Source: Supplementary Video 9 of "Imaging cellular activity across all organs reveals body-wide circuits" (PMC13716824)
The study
The authors image cellular activity, mostly calcium, across the whole body of live larval zebrafish embedded in agarose, and ask how organs and tissues interact at rest and under challenges such as low oxygen.

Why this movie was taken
It belongs to the hypoxia experiments, in which oxygen is switched between 21% (normoxia) and 10% (hypoxia). It shows blood cells, not calcium: in the line Tg(gata1:dsRED) red blood cells carry a red fluorescent protein, displayed here in a dark-purple-to-yellow intensity scale. Left panel, normoxia; right panel, hypoxia. Both are sagittal sections of raw data, taken with a 20x 0.75 NA air objective on a spinning-disk confocal microscope. The methods describe blood-flow imaging as a single plane at 10 Hz. Playback is about 1.5x real time; no clock is printed. Scale bar 50 µm. The white box and arrow mark mesenteric vasculature, which the caption says supplies the endocrine pancreas. The drawings below show the region imaged and labelled cells in a vessel.

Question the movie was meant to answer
Does the movement of red blood cells through different vessels, including those in the box, differ between the two oxygen levels?

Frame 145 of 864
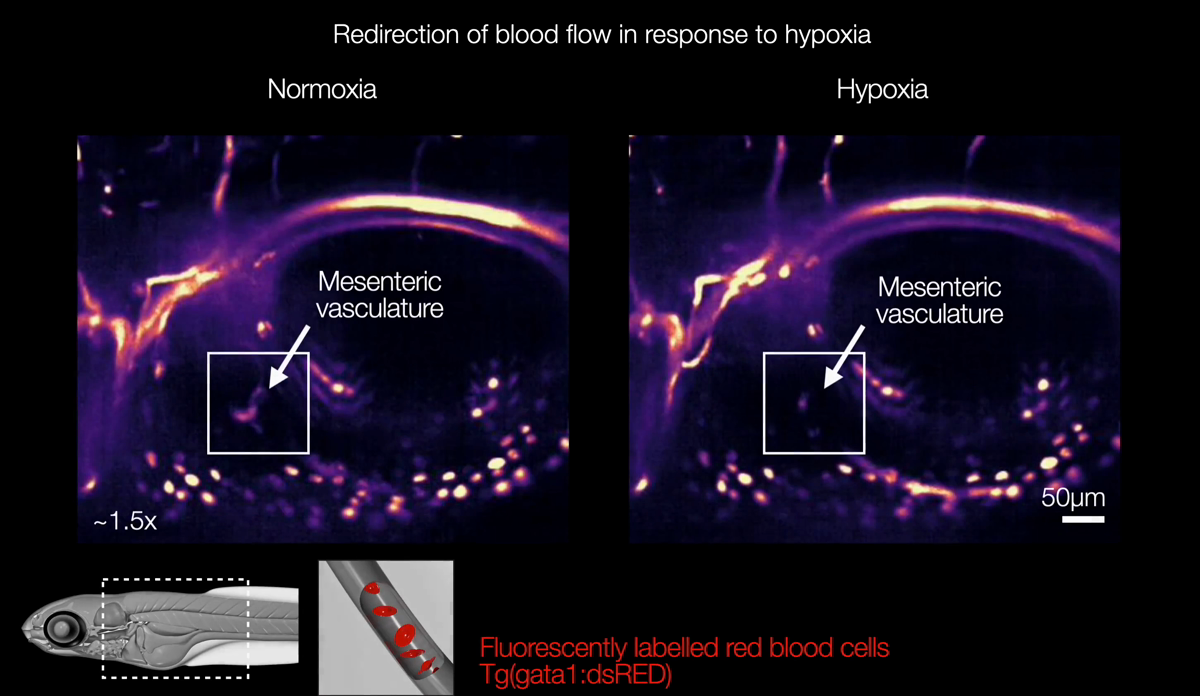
The larva's heart drives nucleated red blood cells, labelled here by gata1:dsRED, through a closed circuit. The axial vessels, probably the dorsal aorta with the cardinal vein beneath it, arch over a dark space that is probably the swim bladder, and thin intersegmental vessels run dorsally into the trunk muscle. In zebrafish, mesenteric arteries branch from the aorta to supply the gut and pancreas, where blood delivers glucose to the islet and carries its hormones away. Small changes in arteriolar tone can alter each organ's share of the blood. The experiment asks whether 10% oxygen does this; in other vertebrates, hypoxia often constricts visceral vessels and spares heart and brain. Larvae this small also take up much oxygen through the skin, so any rerouting need not mean that tissues are starved of it.

At both oxygen levels the axial vessels are packed with cells that merge into continuous bands, while separate oval cells lie along the ventral viscera. In the boxed mesenteric vessels, normoxia shows a short curved streak, probably cells moving during the exposure, whereas hypoxia shows only faint spots. A ventral vessel looks more filled in hypoxia. With so few cells per vessel, one frame cannot separate reduced perfusion from chance gaps between cells.

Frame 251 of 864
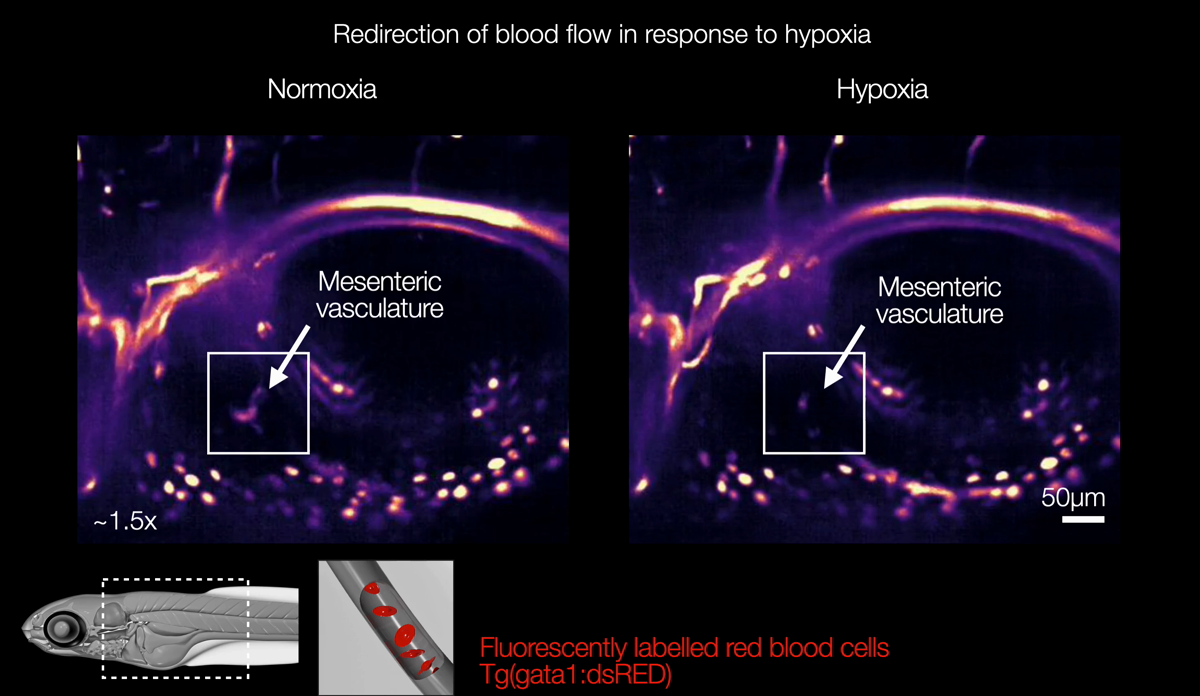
The larva's circulation cannot be followed over this interval, because the movie holds one image in both panels. Every labelled cell keeps its exact place, even in the packed axial vessels, where a beating heart should replace the cells between exposures. This is a pause in playback and not stalled blood, so the streak in the normoxic mesenteric vessels and the faint spots in hypoxia are the same single observation as before.

The held image does allow one correction: many of the oval cells along the ventral viscera, which I grouped with circulating red cells, sit in nearly the same arrangement in both panels. The panels therefore probably show the same larva, and those cells are probably stationary, either non-circulating cells expressing dsRED or autofluorescent ones. Flow is better judged from signals that differ, such as the boxed mesenteric vessels and the ventral vessel, once motion resumes.

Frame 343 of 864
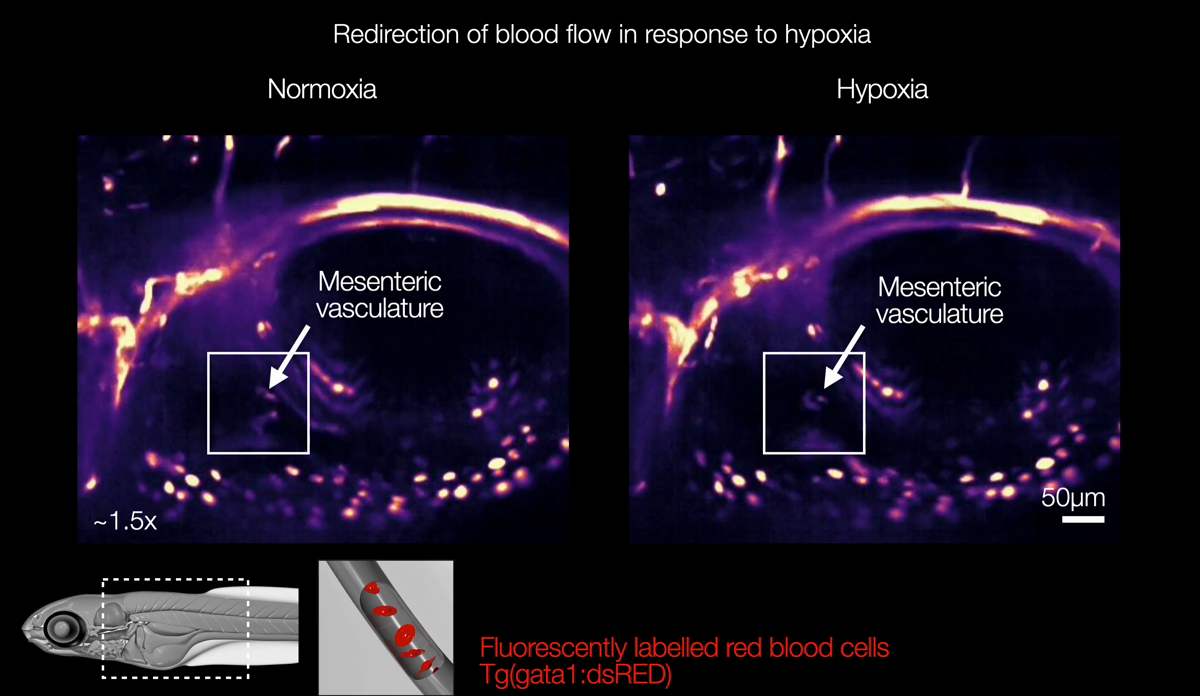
Playback has resumed, and over about 1.8 s, probably several heartbeats, red cells occupy the larva's mesenteric vessels in most exposures in normoxia but only in bursts in hypoxia. In normoxia two compact cells appear, then a streak about 65 µm long in a straight vessel crossing the posterior side of the box, then a coiled streak tracing a tortuous vessel. Similar deliveries recur before the box goes faint. The streaks are probably one or a few cells moving during one exposure.

In hypoxia both vessels are also open. A compact cell accompanies a short streak in the straight vessel, the box stays nearly empty for about half a second, single bright cells reach the tortuous vessel, and finally a streak of about 70 µm fills the straight vessel. Fewer deliveries with the axial vessels still filled would fit a local restriction, perhaps arteriolar constriction upstream, better than a general loss of circulating cells; fullness does not measure speed, however.

The ventral spots stay sharp, arguing against a large focus shift, but in hypoxia they move about 5 µm in the last exposure, as a gut movement would do.

My earlier impression that the ventral vessel was fuller in hypoxia does not hold: it fills intermittently in both conditions, here more often in normoxia.

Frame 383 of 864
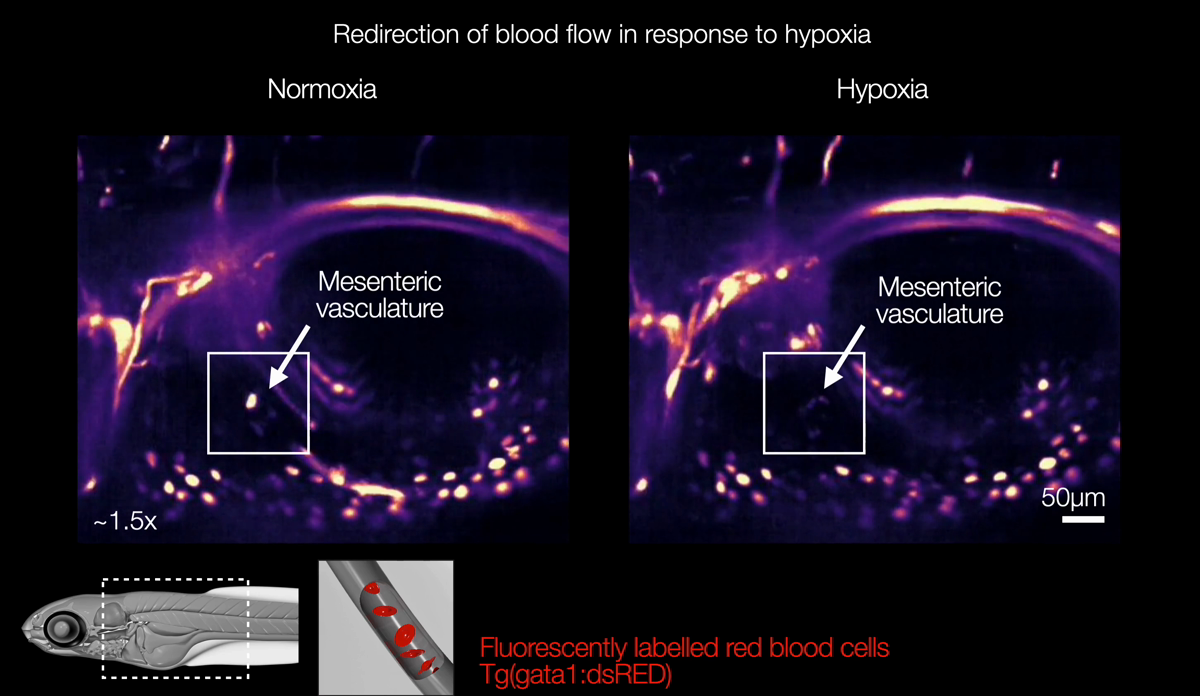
Red cells still enter the boxed mesenteric vessels in hypoxia, so 10% oxygen appears to reduce this supply rather than shut it off. Compact spots, a short curved pair and one bright cell appear there before the vessels return to faint loops. In normoxia, labelled blood repeatedly traces a longer stretch of the tortuous vessel, a straight streak runs along the box edge, and later a single bright cell appears. Longer streaks could mean faster cells or several in file; shorter signals in hypoxia fit slower or sparser delivery, as upstream constriction could cause, but sampled frames cannot separate these.

Isolated cells also appear in hypoxia between the box and the anterior vessels, and finally a cluster just dorsal to the box. These may be neighbouring visceral branches still receiving blood, though so few cells do not establish diversion.

The ventral vessel fills intermittently in both conditions, so my earlier suggestion that it fills more often in normoxia is not supported here.

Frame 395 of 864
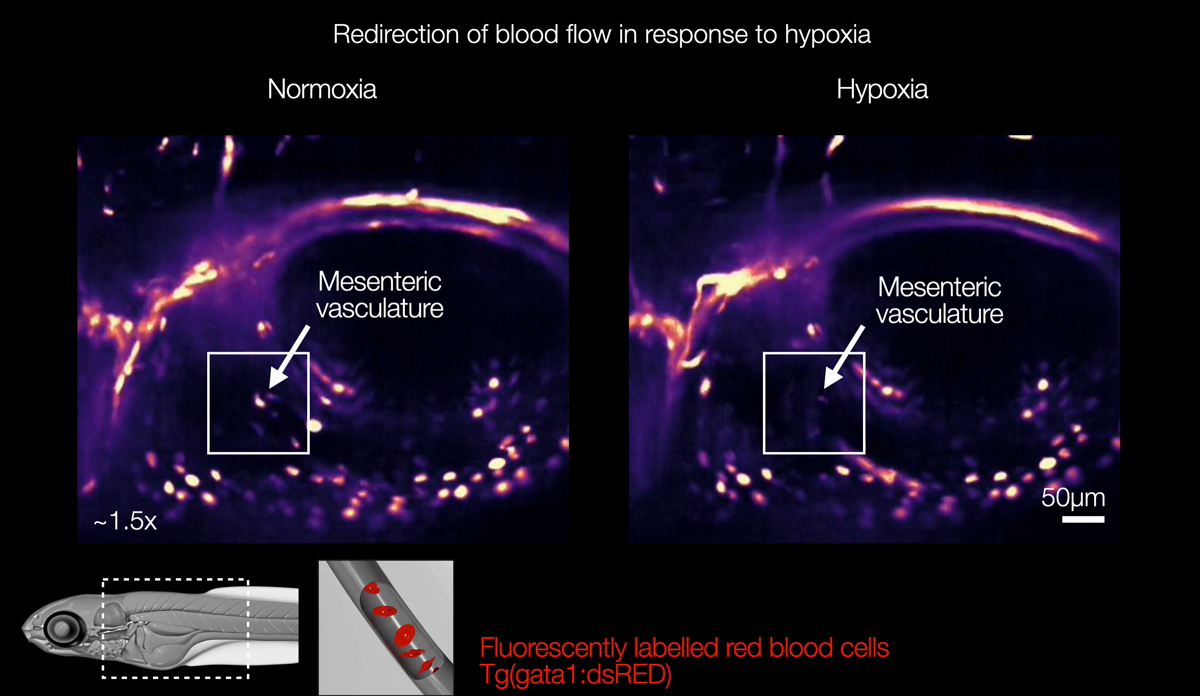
Delivery to the mesenteric vessels is pulsed at both oxygen levels, and a single pulse here does not separate normoxia from hypoxia. At 10 Hz this interval holds only about three new exposures, roughly one heartbeat at typical larval rates. In normoxia a compact cell gives way to a curved streak, then the vessels go faint until a bright cell appears at the posterior edge of the box. In hypoxia one bright cell appears, remains within about a cell's length in the next exposure while dimming, and is then gone. If it is the same cell, it slowed or paused before leaving the plane, as weak driving pressure would allow; but normal diastolic slowing or a second cell could look alike.

In hypoxia the anterior vessels change from separate cells to continuous streaks, and the ventral vessel fills intermittently, so flow continues elsewhere. The cluster I noted dorsal to the box was partly a fixed spot present in both panels; only the cells beside it were transient.

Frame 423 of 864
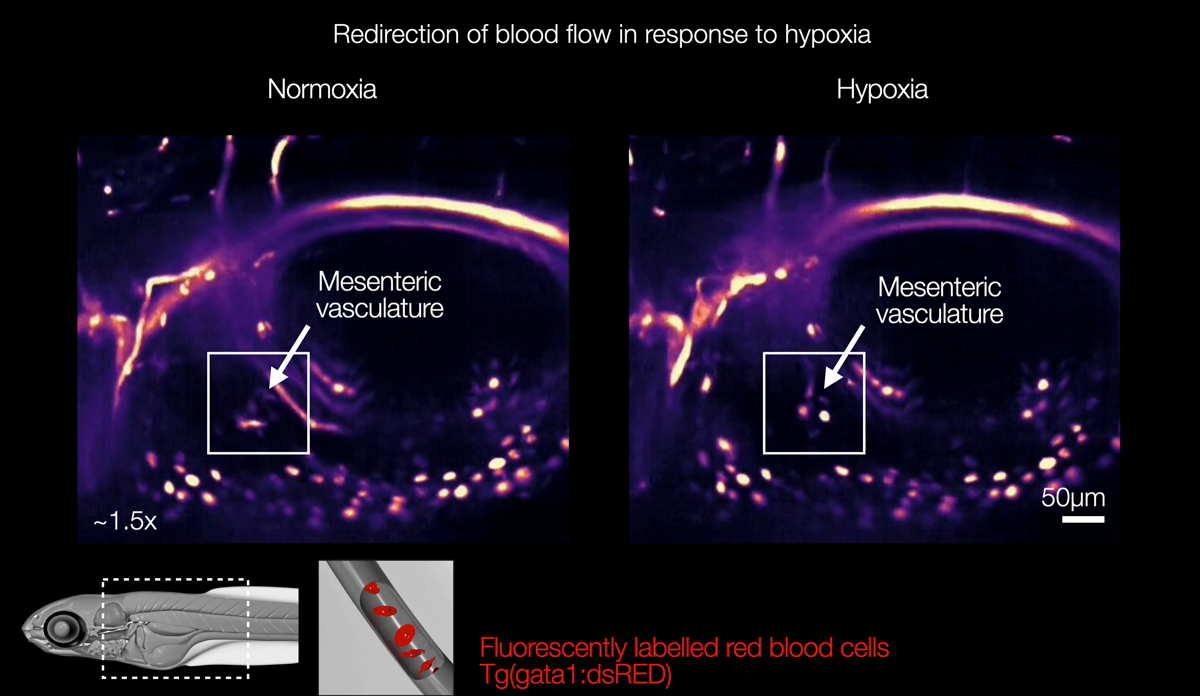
Red cells reach the boxed mesenteric vessels in bursts at both oxygen levels, but in hypoxia the gaps look longer. Over about 0.7 s, probably two heartbeats or so, normoxic cells occupy the tortuous vessel in most exposures, and a streak of roughly 80–90 µm finally fills the straight vessel crossing the posterior edge of the box. In hypoxia one cell appears early while a fainter streak follows the same straight vessel; the box then stays nearly empty until a bright cluster arrives and gives way to separate, compact cells.

That straight vessel therefore stays open at 10% oxygen, supporting reduced delivery over closure. Compact cells fit slower movement, as partial arteriolar constriction could cause, but sparse cells splitting unevenly at branch points could also produce gaps.

The axial vessels remain packed, and anterior and intersegmental vessels still carry cells in hypoxia, so circulation as a whole continues. This short window does not show where any diverted blood goes.

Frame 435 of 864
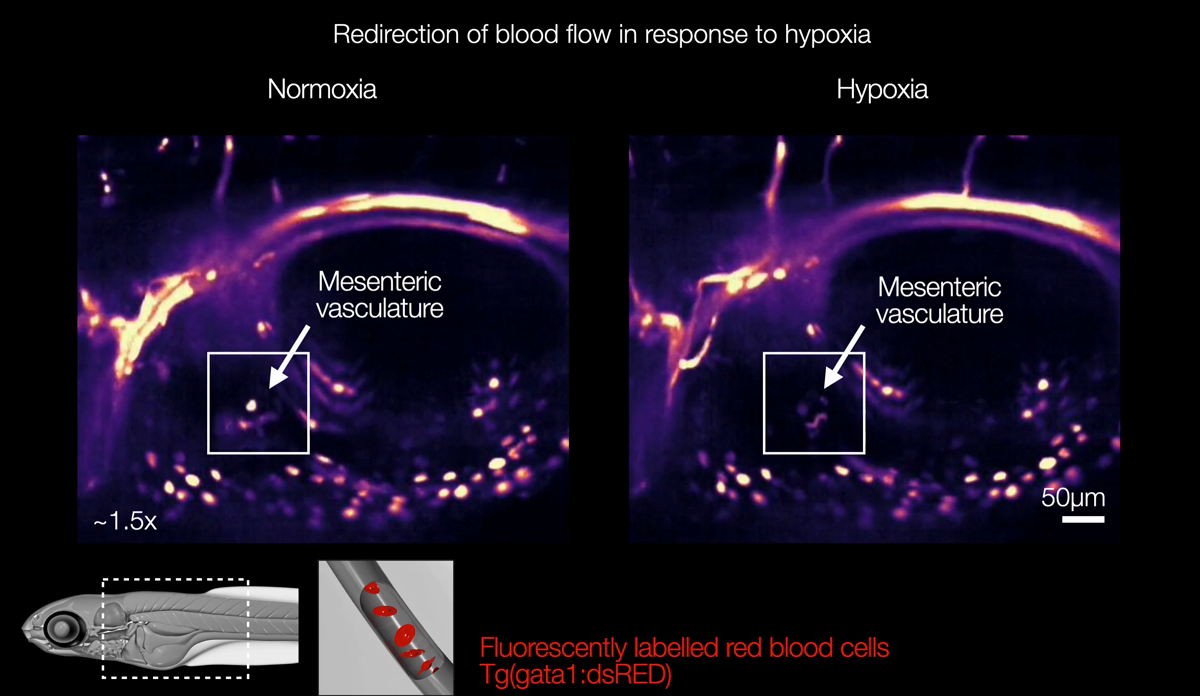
Red cells pass through the boxed mesenteric vessels at both oxygen levels and then leave them nearly empty for one exposure, so a brief gap is not specific to hypoxia. These three new exposures span about 0.3 s, roughly one beat at typical larval rates. In normoxia the long streak gives way to compact cells, the box empties, and a bright cell returns with a weak curved trail. In hypoxia compact cells are rearranged, vanish, and are followed only by a short, faint curved streak.

Because normoxic cells also look compact just after streaking, compactness probably reflects slowing between pulses in part, which weakens my use of it as a sign of constriction.

The anterior vessels differ more: in normoxia they dim as the box empties and then fill broadly as cells return, whereas in hypoxia they carry a long continuous streak while the box is empty. That fits blood favouring other routes, but different cardiac phases or chance cell spacing could produce it in a single beat.

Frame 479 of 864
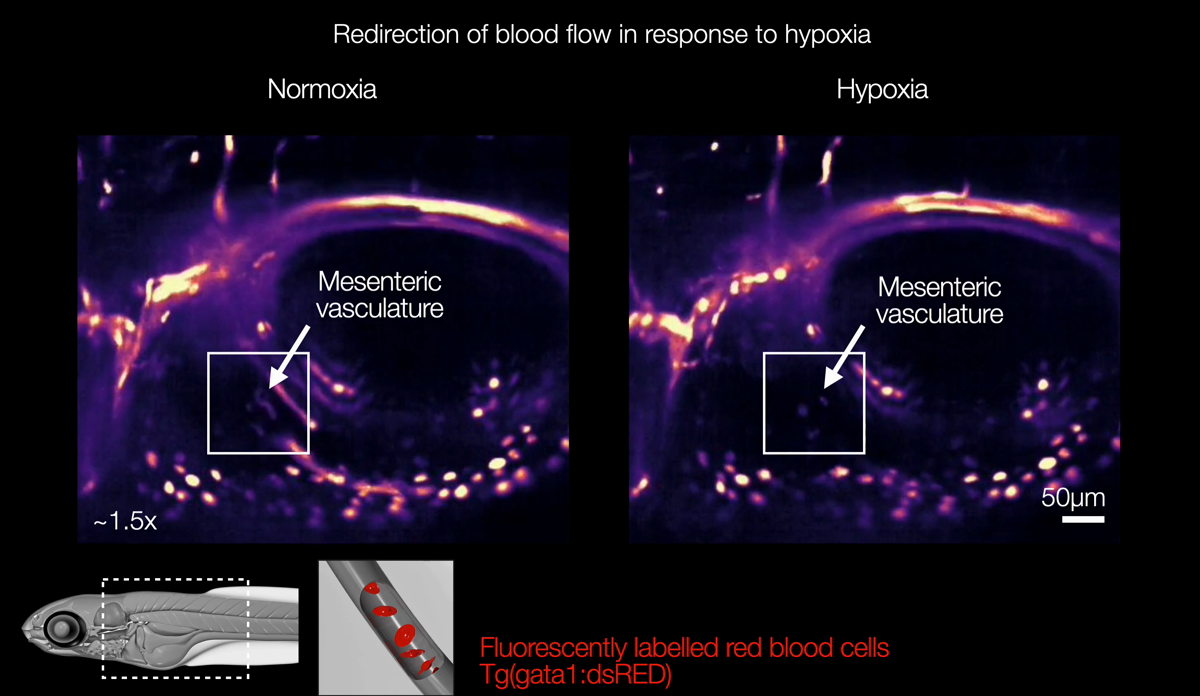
Over roughly 1.1 s, probably two or more heartbeats, the larva supplies its mesenteric vessels with red cells repeatedly in normoxia but rarely in hypoxia. In normoxia, compact cells give way to a bright curved streak, separate cells and another streak in the tortuous vessel; finally the straight vessel fills as that loop goes faint. In hypoxia, the short curved streak fades, a small cell appears in the loop, and one streak of about 70 µm then crosses the straight vessel. After that the box holds little beyond faint spots for about half a second.

The straight vessel is therefore still open at 10% oxygen, and the cell in it moves as far in one exposure as normoxic cells do. Deliveries are fewer, which reduced inflow, perhaps from upstream constriction, would explain. Plasma may still flow, since narrow branches can receive few cells, and a chance run of empty blood remains possible.

Early on, the hypoxic axial band breaks briefly into separate pieces as the gut shifts a few micrometres, so aortic blood probably slows for a moment. It streaks again in the next exposure, and anterior and intersegmental vessels keep carrying cells, so the heart has not failed. In normoxia, the straight vessel's streak lines up with filling in the ventral vessel, suggesting they connect.

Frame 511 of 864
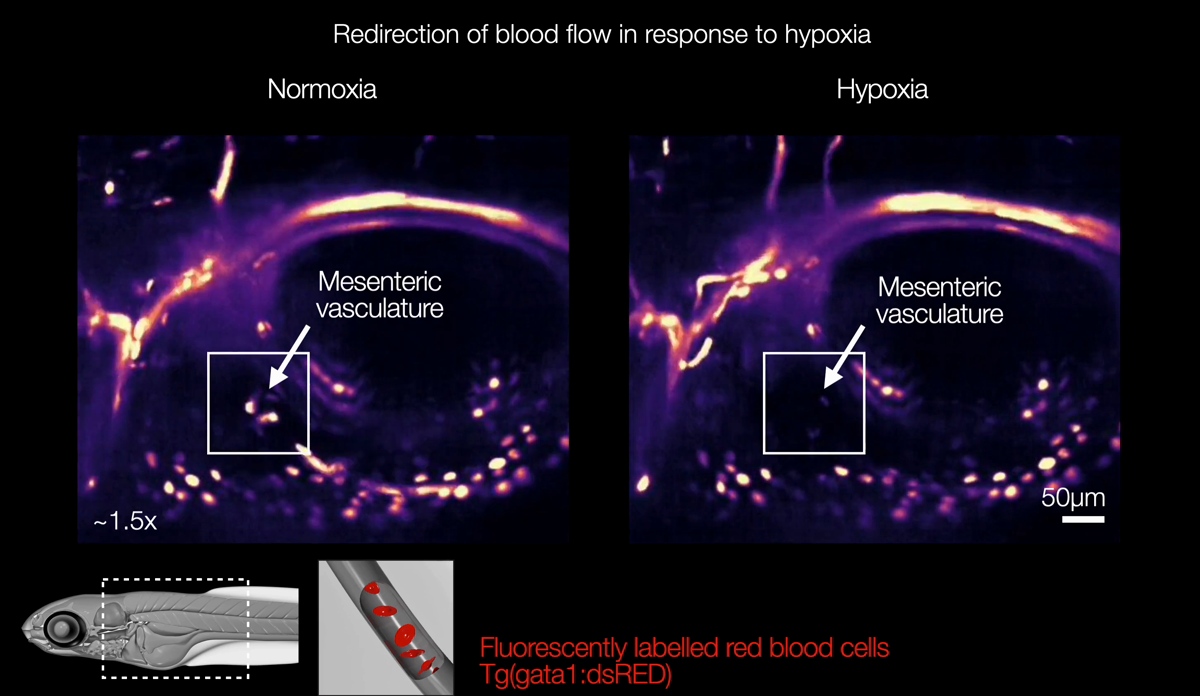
The contrast persists for roughly another 0.8 s: the larva's mesenteric vessels keep receiving red cells in normoxia, but only one distinct cell appears in hypoxia before the box returns to faint traces. The vessels have therefore not closed completely, and the longer run of sparse delivery makes sustained reduced inflow more likely than chance spacing, though uneven cell splitting at branches remains possible.

In normoxia, compact cells are followed by a bright coiled streak in the tortuous vessel while the straight vessel fills, probably a systolic surge. The loop then fades, with single cells at the posterior edge, before compact cells return and the ventral vessel fills again.

At its fullest, the straight vessel bends posteriorly beyond the box, while the ventral streak starts at the box's ventral corner, so my suggestion that they connect is now less secure.

Anterior vessels in hypoxia carry long, shifting streaks throughout, so pumping continues; a restriction nearer the viscera remains the better explanation.

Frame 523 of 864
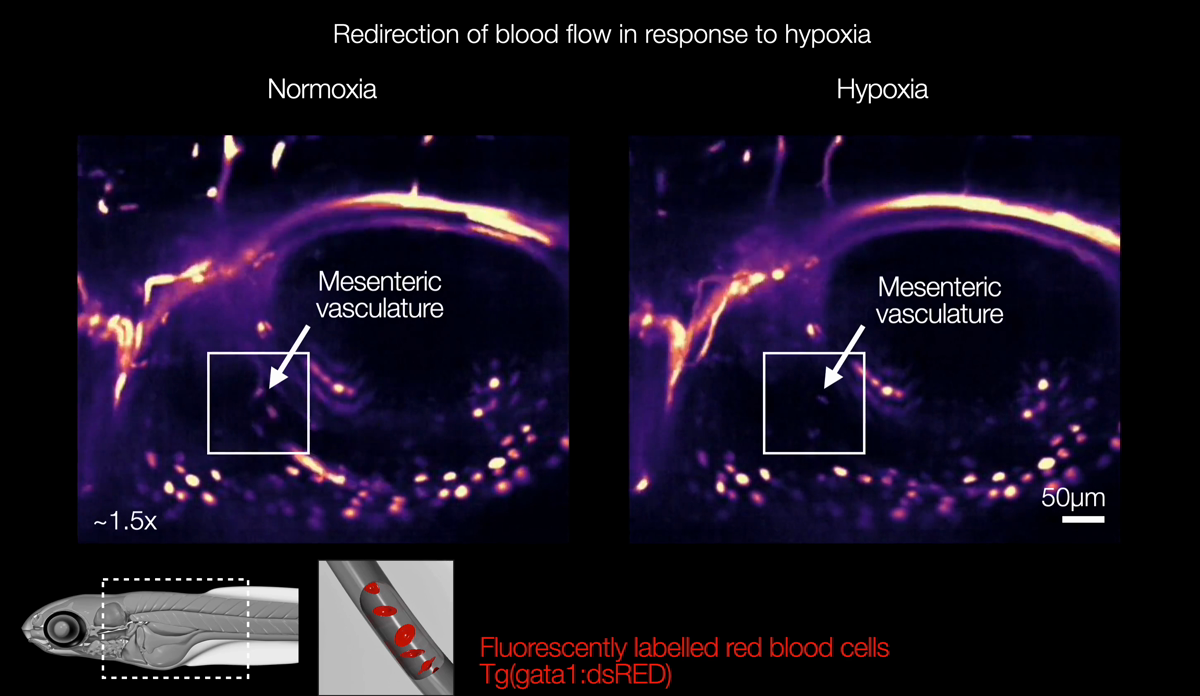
The larva delivers red cells to different visceral branches at different moments, and in hypoxia the boxed mesenteric vessels still miss out. Over about 0.3 s, roughly one heartbeat at typical larval rates, normoxic cells first occupy the tortuous vessel. A streak then runs along the straight vessel and past the box's posterior edge, the box almost empties, and finally a few dim cells return to the tortuous vessel as the ventral vessel refills. In hypoxia the box holds only faint traces throughout.

The hypoxic ventral vessel nevertheless carries a bright streak for one exposure, with no visible cell in the straight vessel just before it. Some visceral blood therefore still flows at 10% oxygen, so any restriction is probably selective among branches. This further weakens my suggested link between straight and ventral vessels, although cells could arrive from outside the plane.

Normoxia also shows a nearly empty exposure, so this interval extends the earlier contrast only modestly. Anterior streaks keep changing in hypoxia, confirming continued circulation.

